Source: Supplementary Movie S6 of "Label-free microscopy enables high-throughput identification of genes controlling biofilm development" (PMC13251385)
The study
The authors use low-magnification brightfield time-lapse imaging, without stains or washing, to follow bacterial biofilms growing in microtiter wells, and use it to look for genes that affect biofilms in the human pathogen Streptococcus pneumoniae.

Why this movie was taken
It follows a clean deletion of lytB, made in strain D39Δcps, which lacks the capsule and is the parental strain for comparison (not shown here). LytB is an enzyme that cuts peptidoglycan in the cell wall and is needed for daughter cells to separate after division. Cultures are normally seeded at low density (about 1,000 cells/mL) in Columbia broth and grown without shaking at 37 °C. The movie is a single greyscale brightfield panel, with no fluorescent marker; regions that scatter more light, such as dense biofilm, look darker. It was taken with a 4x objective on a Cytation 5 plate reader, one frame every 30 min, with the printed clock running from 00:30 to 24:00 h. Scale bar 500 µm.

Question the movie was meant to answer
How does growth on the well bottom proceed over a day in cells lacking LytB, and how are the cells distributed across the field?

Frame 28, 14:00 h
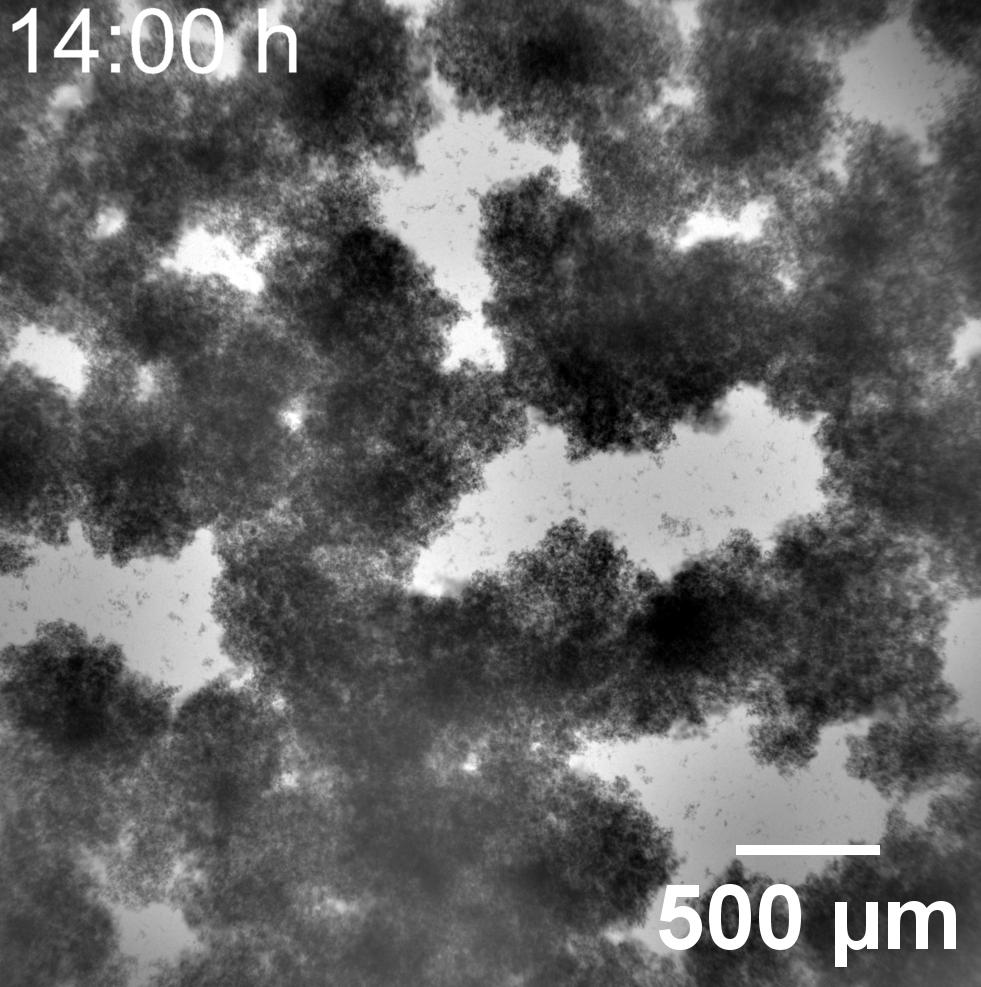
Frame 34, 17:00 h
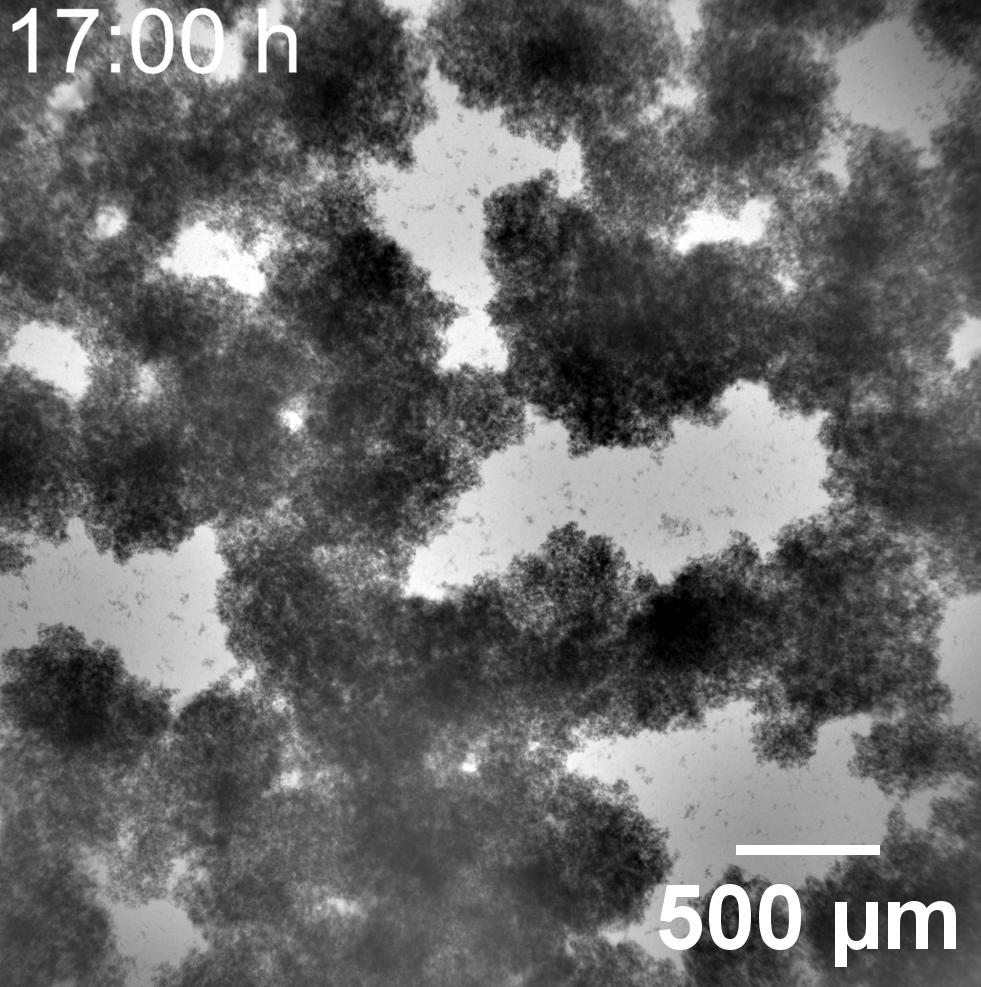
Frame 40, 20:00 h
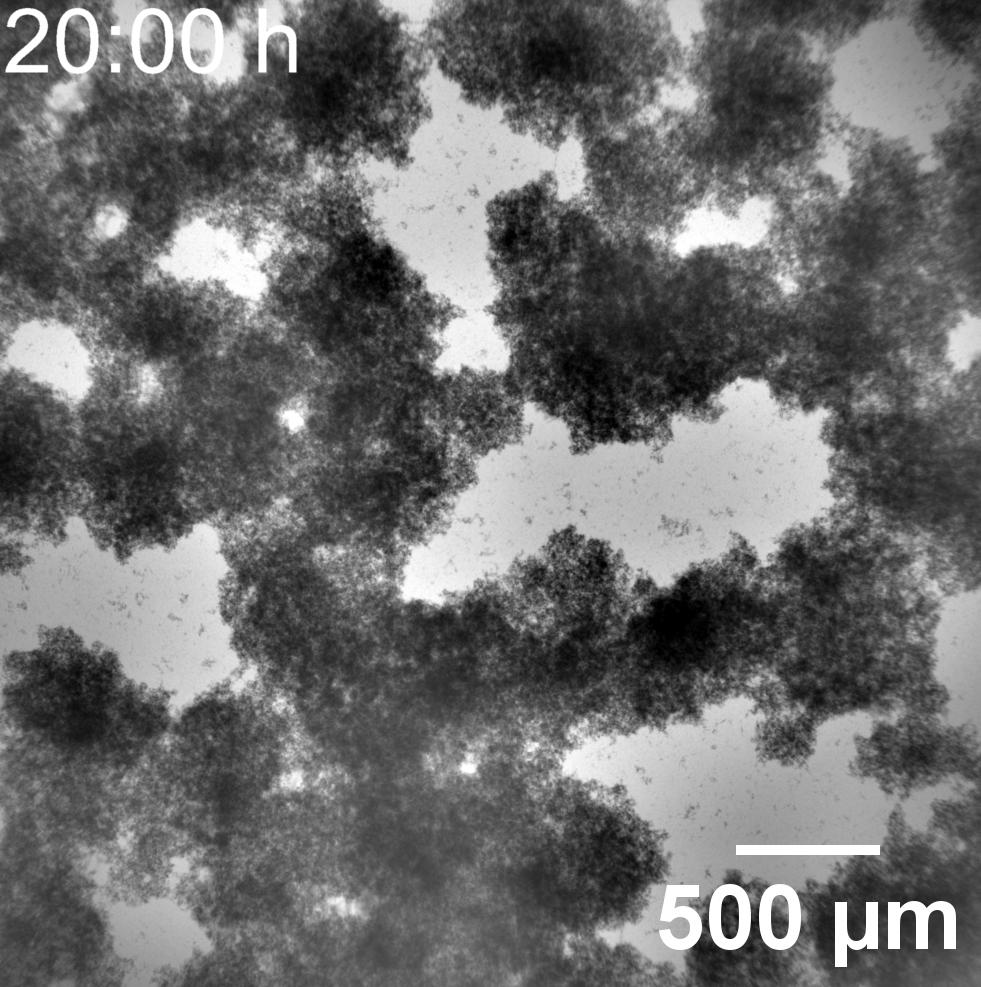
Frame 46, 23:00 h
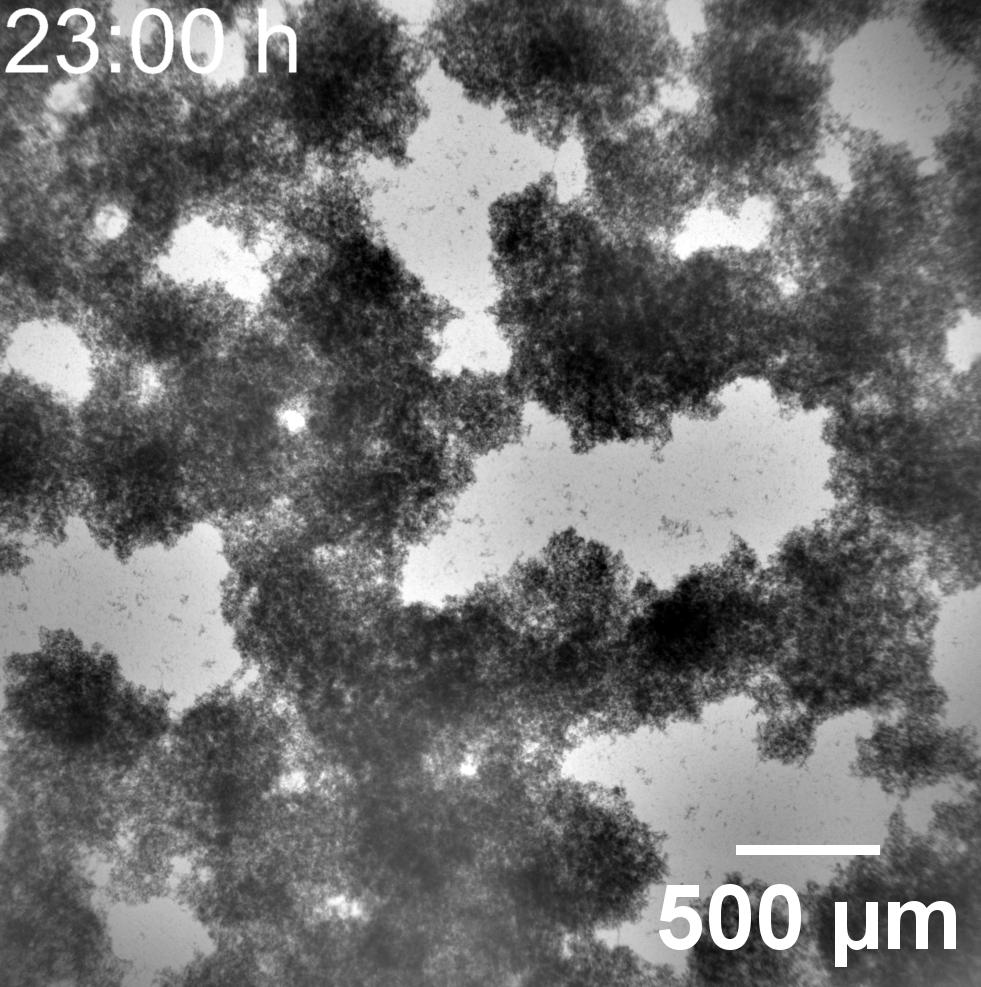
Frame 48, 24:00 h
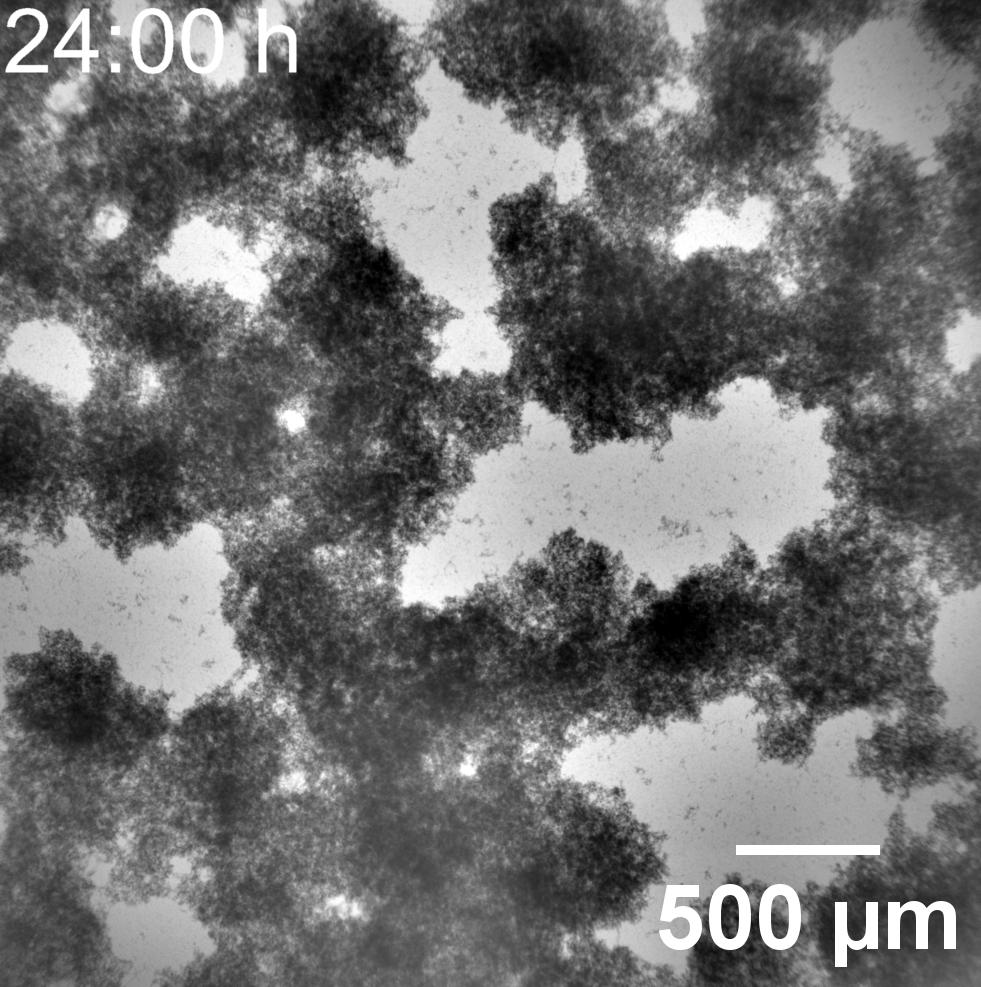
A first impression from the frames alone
Resting lytB biofilm contracts as one coherent body for about twelve hours. Seen: spreading stops by about 10:30 h, and from about 12:00 h nearly every margin retreats. Opposite banks of a lane move apart while the specks and the wispy tangle between them stay fixed. My notes put the total at some 30-40 µm, with smaller shifts deeper in, and the movement is almost over by 24:00 h. Individual marginal lobes keep their shape as they move. Inference: this looks like a linked material shrinking, not cells falling off the rim. Linkage through uncut poles could transmit the strain; loss of cell volume, acid-induced matrix collapse or internal lysis could drive it. The background describes growth and distribution but no contraction phase. The lag of about 1.5 h between arrest and retreat suggests a second event, beyond the simple end of division.

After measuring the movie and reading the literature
Resting pneumococcal biofilms slowly shrink as connected sheets
In two of four pneumococcal movies, a mutant that cannot separate its daughter cells and its parental strain, the biofilm clearly pulls inward as connected material for about 12 hours after growth stops; the cause is untested.

First, what could not be tested: each strain is one well, the parental and ΔlytB movies come from different instruments, and there is no z-stack, pH, osmolarity or viability record. The movement is seen; its cause is not.

In the ΔlytB movie, spreading slows steadily and reverses at about 11:00 h. From then to 24:00 h, 4 of 4 banks of the central lane move away from it by 7-11 pixels each (25-38 µm), while floor specks stay within about 1-2 pixels. Texture behind the edge moves too: 24 µm near the margin, 11 µm at 125-208 µm depth. Beyond 312 µm there is no net inward movement, so the whole sheet does not translate. The edge retreats 26-31 µm, slightly more than the material behind it; rim loss can be only a minor part. Thick regions lose 8-15% of their area, thin ones about 1%. Synthetic strains are recovered, and blur plus brightness change reads only -0.12%. The observation is confirmed.

The interpretation holds in part. Coherent contraction is well supported; a LytB-specific cause is not. In the parental movie, 5 of 5 large colonies that I picked lose 3.7-12.7% of their area by 24 h. Their early rates lie near the blur artefact, but the loss builds up steadily. SV36 cps* falls by only about 1.2% net in its darkest class and ΔcbpA by 1.2-1.3% in 2 of 2 colonies; neither is secure. Thus contraction is clear in 2 of 4 pneumococcal movies. Induced V. cholerae settles near zero strain, although its temperature and medium differ. The supposed 1.5 h lag came out against the reader: the strain rate declines smoothly through zero.

Loss of biofilm volume is a reasonable but untested cause. Display greys go both ways: contracting ΔlytB parcels lighten, parental ones darken. Colony sharpness also rises, so settling or clearing may accompany the shrinkage. Stronger contraction in ΔlytB may reflect instrument or thickness, not LytB.

The source paper describes faster growth, more biomass and fewer interstitial cells in ΔlytB. Fig 6B is almost flat after about 9 h, and Fig 6A thumbnails are too small to show the retreat. The nearest result opened is shrinkage of V. cholerae biofilms after an imposed osmotic shock. Spontaneous post-growth contraction of pneumococcal biofilm was not found in nine searches, a limited search.

A decisive test would film parental, ΔlytB and ΔcbpA in several sealed wells on one instrument, with z-stacks and pH.

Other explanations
1. Rim loss as main cause: under 5%. Displacement 60-200 µm behind the edge is 11-17 µm and lobes keep shape. A small part remains possible (edge 26-31 against material 24 µm).
2. Drift, focus or contrast: under 5% for ΔlytB, about 10% for parental. Opposite banks move apart around fixed specks; blur plus gain gives -0.12%; V. cholerae settles near zero. Sharpness does rise, so vertical settling or clearing may accompany it. For SV36 cps* and ΔcbpA (about -1% net) an optical cause is not excluded.
3. LytB-specific linkage as a required cause: about 5%, because the parental strain contracts. A contribution to size and speed is untested (about 35%).
4. Evaporation shrinking the biofilm osmotically: about 15%; no osmolarity record found. V. cholerae not shrinking is weak evidence against (30 °C, other medium).
5. Acid-driven matrix or surface-protein collapse: about 20%; untested.
6. Domes slumping under gravity: about 5%; slumping should move edges outward.

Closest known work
Nearest opened: PMC5569112 (passages read). V. cholerae submerged biofilms shrink within minutes after an imposed hyperosmotic shock, strongly in matrix mutants (60% volume loss in one). Same: biofilm shrinks as a linked gel. What is left as new: shrinkage without an imposed shock, over 12 h after growth arrest, in pneumococcus.
PMC4536489 (opened, only opening passages seen): staphylococcal biofilm assembly and disassembly by pH-dependent matrix phase stability; no slow contraction seen there.
PMC9486643 (opened, searched for contraction words): B. subtilis colony motion; only agar shrinkage found.
PMC5393624 (not opened; abstract opening): S. gordonii lytB mutant forms chains and impaired biofilm.
PMC13251385 (source, read in parts): no contraction found.

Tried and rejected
Whole-box registration of lanes was misleading because boxes included moving banks, and the low box held the scale bar; replaced by speck-only templates. The 'left lane specks' box still held an edge and the 'low lane' box the scale bar, so neither is used. Positive strain inside lanes is a window effect of two separating banks. Parental thin lawn reads +2 to +3%: stretching or the same window effect, undecided. The first field-wide run gave pictures of two movies and no printed values; numbers come from checks. Grey level as proof of lysis was rejected: uncalibrated and opposite in sign between ΔlytB and parental.

